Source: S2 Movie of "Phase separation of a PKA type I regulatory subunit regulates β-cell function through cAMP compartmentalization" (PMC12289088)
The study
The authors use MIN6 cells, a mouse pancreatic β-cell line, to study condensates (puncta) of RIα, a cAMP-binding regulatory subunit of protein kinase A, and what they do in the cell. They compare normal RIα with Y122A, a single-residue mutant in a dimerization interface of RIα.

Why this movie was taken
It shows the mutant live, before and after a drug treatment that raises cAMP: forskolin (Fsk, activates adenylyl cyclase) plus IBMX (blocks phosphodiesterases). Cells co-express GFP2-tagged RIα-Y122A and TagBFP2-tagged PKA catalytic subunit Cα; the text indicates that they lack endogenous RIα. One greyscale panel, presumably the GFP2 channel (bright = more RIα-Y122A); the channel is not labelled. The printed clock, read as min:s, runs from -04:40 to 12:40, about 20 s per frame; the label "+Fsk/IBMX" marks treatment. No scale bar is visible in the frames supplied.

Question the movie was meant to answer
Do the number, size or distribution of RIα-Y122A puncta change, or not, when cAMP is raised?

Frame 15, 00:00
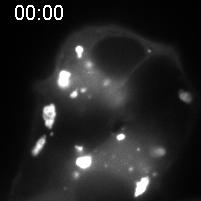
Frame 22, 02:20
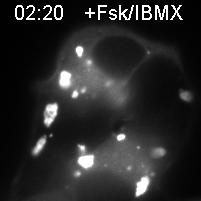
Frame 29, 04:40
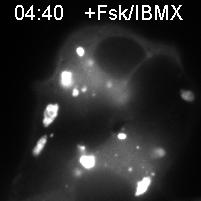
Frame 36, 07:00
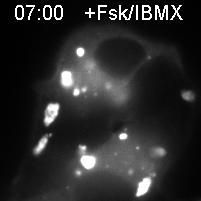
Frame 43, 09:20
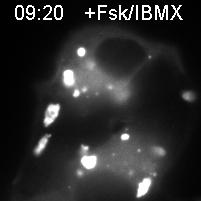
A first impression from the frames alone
Three RIα-Y122A bodies in the same cell become rounder, mainly after forskolin/IBMX. The notes follow only the pear-shaped body, but two neighbours seem to change in the same sense. The pear keeps its tail through about 02:20 and loses it by about 04:40. The largest body goes from an oblique, waisted outline to a smooth upright oval by about 09:00. The larger paired punctum goes from teardrop or oblong, already changing before the drugs, to a compact oval. The mottled and rod-shaped bodies in the dim area stay angular. The mutant may fail to form new puncta while cAMP, or Cα release, softens existing bodies in some cells, a material response that puncta counts would miss. Alternatives are bodies turning as the cell moves, slow relaxation unrelated to treatment, and saturation smoothing the outlines.

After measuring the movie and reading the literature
One mutant clump looks rounder, perhaps just turning
In this film only one of eight clumps of mutant PKA protein becomes clearly rounder in outline, and a clump tipping towards the lens fits the pictures slightly better than one that melts into a ball, so a softening effect of the drug is not shown.

No test of cause is possible with these files: there is no vehicle movie, no z-stack and no FRAP of the mutant. The one test of mechanism I could run came out against melting.

The first reader saw three RIα-Y122A bodies become rounder, mainly after forskolin/IBMX. I tracked eight bodies. One rounds strongly. The pear beside the nucleus goes from an aspect ratio of about 1.8 to 1.07-1.11 at every grey level tried, and background subtraction keeps the change. The largest body dips from 1.48 to 1.37 and returns to 1.44 as it turns and smooths slightly; the larger paired punctum did most of its rounding before treatment. The mottled and rod-shaped bodies stay angular, as stated. One body in the lower cell changes a little, 1.29 to 1.20, and keeps its flat top.

Did the pear melt, or turn? Signs of merging are a tail that thickens before it shortens and the authors' picture, in which it looks almost like a separate bead. But a rigid body tipping towards the lens also loses its tail and widens. Measured area and width lie nearer to tipping than to merging. A clipped three-dimensional model fitted to the pear before drug favours tipping over a volume-conserving spheroid in 12 of 12 comparisons, with a steadily rising angle. The margin is small, neither model fits perfectly, and the spheroid is a crude picture of a merging pear. I put tipping or refocusing at about 50%, drug-independent merging at 35%, and drug-induced softening near 7%.

Timing does not rescue the softening idea. Length shortens from about 1 min after treatment, close to when wild-type puncta appear. Yet circularity was already rising, one measure's onset limits reach before treatment, and apparent size wobbles just then. The wild-type movie has no tailed large body.

The paper reports no change in Y122A puncta number or pre-existing area and calls large pre-formed RIα bodies gel-like. This cell is the authors' reviewer figure, where the change is visible but unmentioned. The nearest paper opened, on RIβ, has gel-like mutant puncta that fuse during cAMP stimulation, with no further rise in FRAP recovery from the drugs.

What is seen: one body's outline rounds. What is untested: whether its shape changed in three dimensions, and whether cAMP mattered. Unsaturated z-stacks with drug and vehicle would settle both.

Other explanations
(1) Slow coalescence or relaxation of the pear with a small satellite, independent of drug, about 35%. FOR: the tail is thin and dim at frame 1 (2.5-3 px) and thicker by frame 19 (4.3-4.5 px) before it shortens; the authors' before picture shows it almost as a separate bead; raw volume of revolution is about constant (equivalent diameter 9.29 -> 9.38 and 7.56 -> 7.82 px), with roughly +/-10% scatter. AGAINST: checks as above; length stalled about 4 min before drug. Pre-formed wild-type bodies recover only 0.30 in FRAP, which permits but does not show flow; Y122A was not measured.
(2) cAMP or Cα release softens existing bodies, about 7%. FOR: shortening quickens about 1 min after treatment, near the time wild-type puncta appear (01:00-01:40). AGAINST: 1 of 8 bodies; two of the three named bodies do not fit; rounding began before drug; onset limits reach before drug in one measure; tilt fits better.
(3) Other, including clipping, haze or focus alone, about 8% for the pear (four thresholds and background subtraction agree), and more likely for the small smoothing of the largest body.

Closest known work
Nearest opened besides the source: PMC12369641, RIβ condensates in HEK293T. Gel-like RIβ-L50R puncta still fuse during cAMP stimulation; Cα co-expression slightly raises FRAP recovery but Fsk/IBMX does not raise it further (P=0.387); Cα turns RIβ-ΔLinker fibres into spherical puncta. Same: PKA RI mutants whose material state depends on Cα. Differs: RIβ, new puncta, another cell type, no rounding of one existing body. 
PMC12289088 (source, opened): minute-scale coalescence of new wild-type RIα puncta. 
PMC8514506 (title and opening only, not opened): viscoelastic condensate fusion. 
The authors' earlier RIα papers (refs 8, 10) were not found in readable form. 
What is left as new: only the unreported outline change of one Y122A body, with cause unknown.

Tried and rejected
My own first reading, coalescence at about 55%, is withdrawn: I had called the measurements intermediate between tilt and coalescence, but rechecking checks they sit nearer tilt, and the forward model in a check agrees in 12 of 12 comparisons. Constant volume of revolution as proof of merging: rejected, since raw widths carry rising haze and the background-subtracted area falls further than merging predicts. Broken-stick onset as proof of a drug effect: limits differ between measures and one reaches before drug; circularity was already rising. Grey-130 tracking of the largest body and paired punctum: outlines merge, discarded. Wild-type movie as a rounding control: no tailed body.

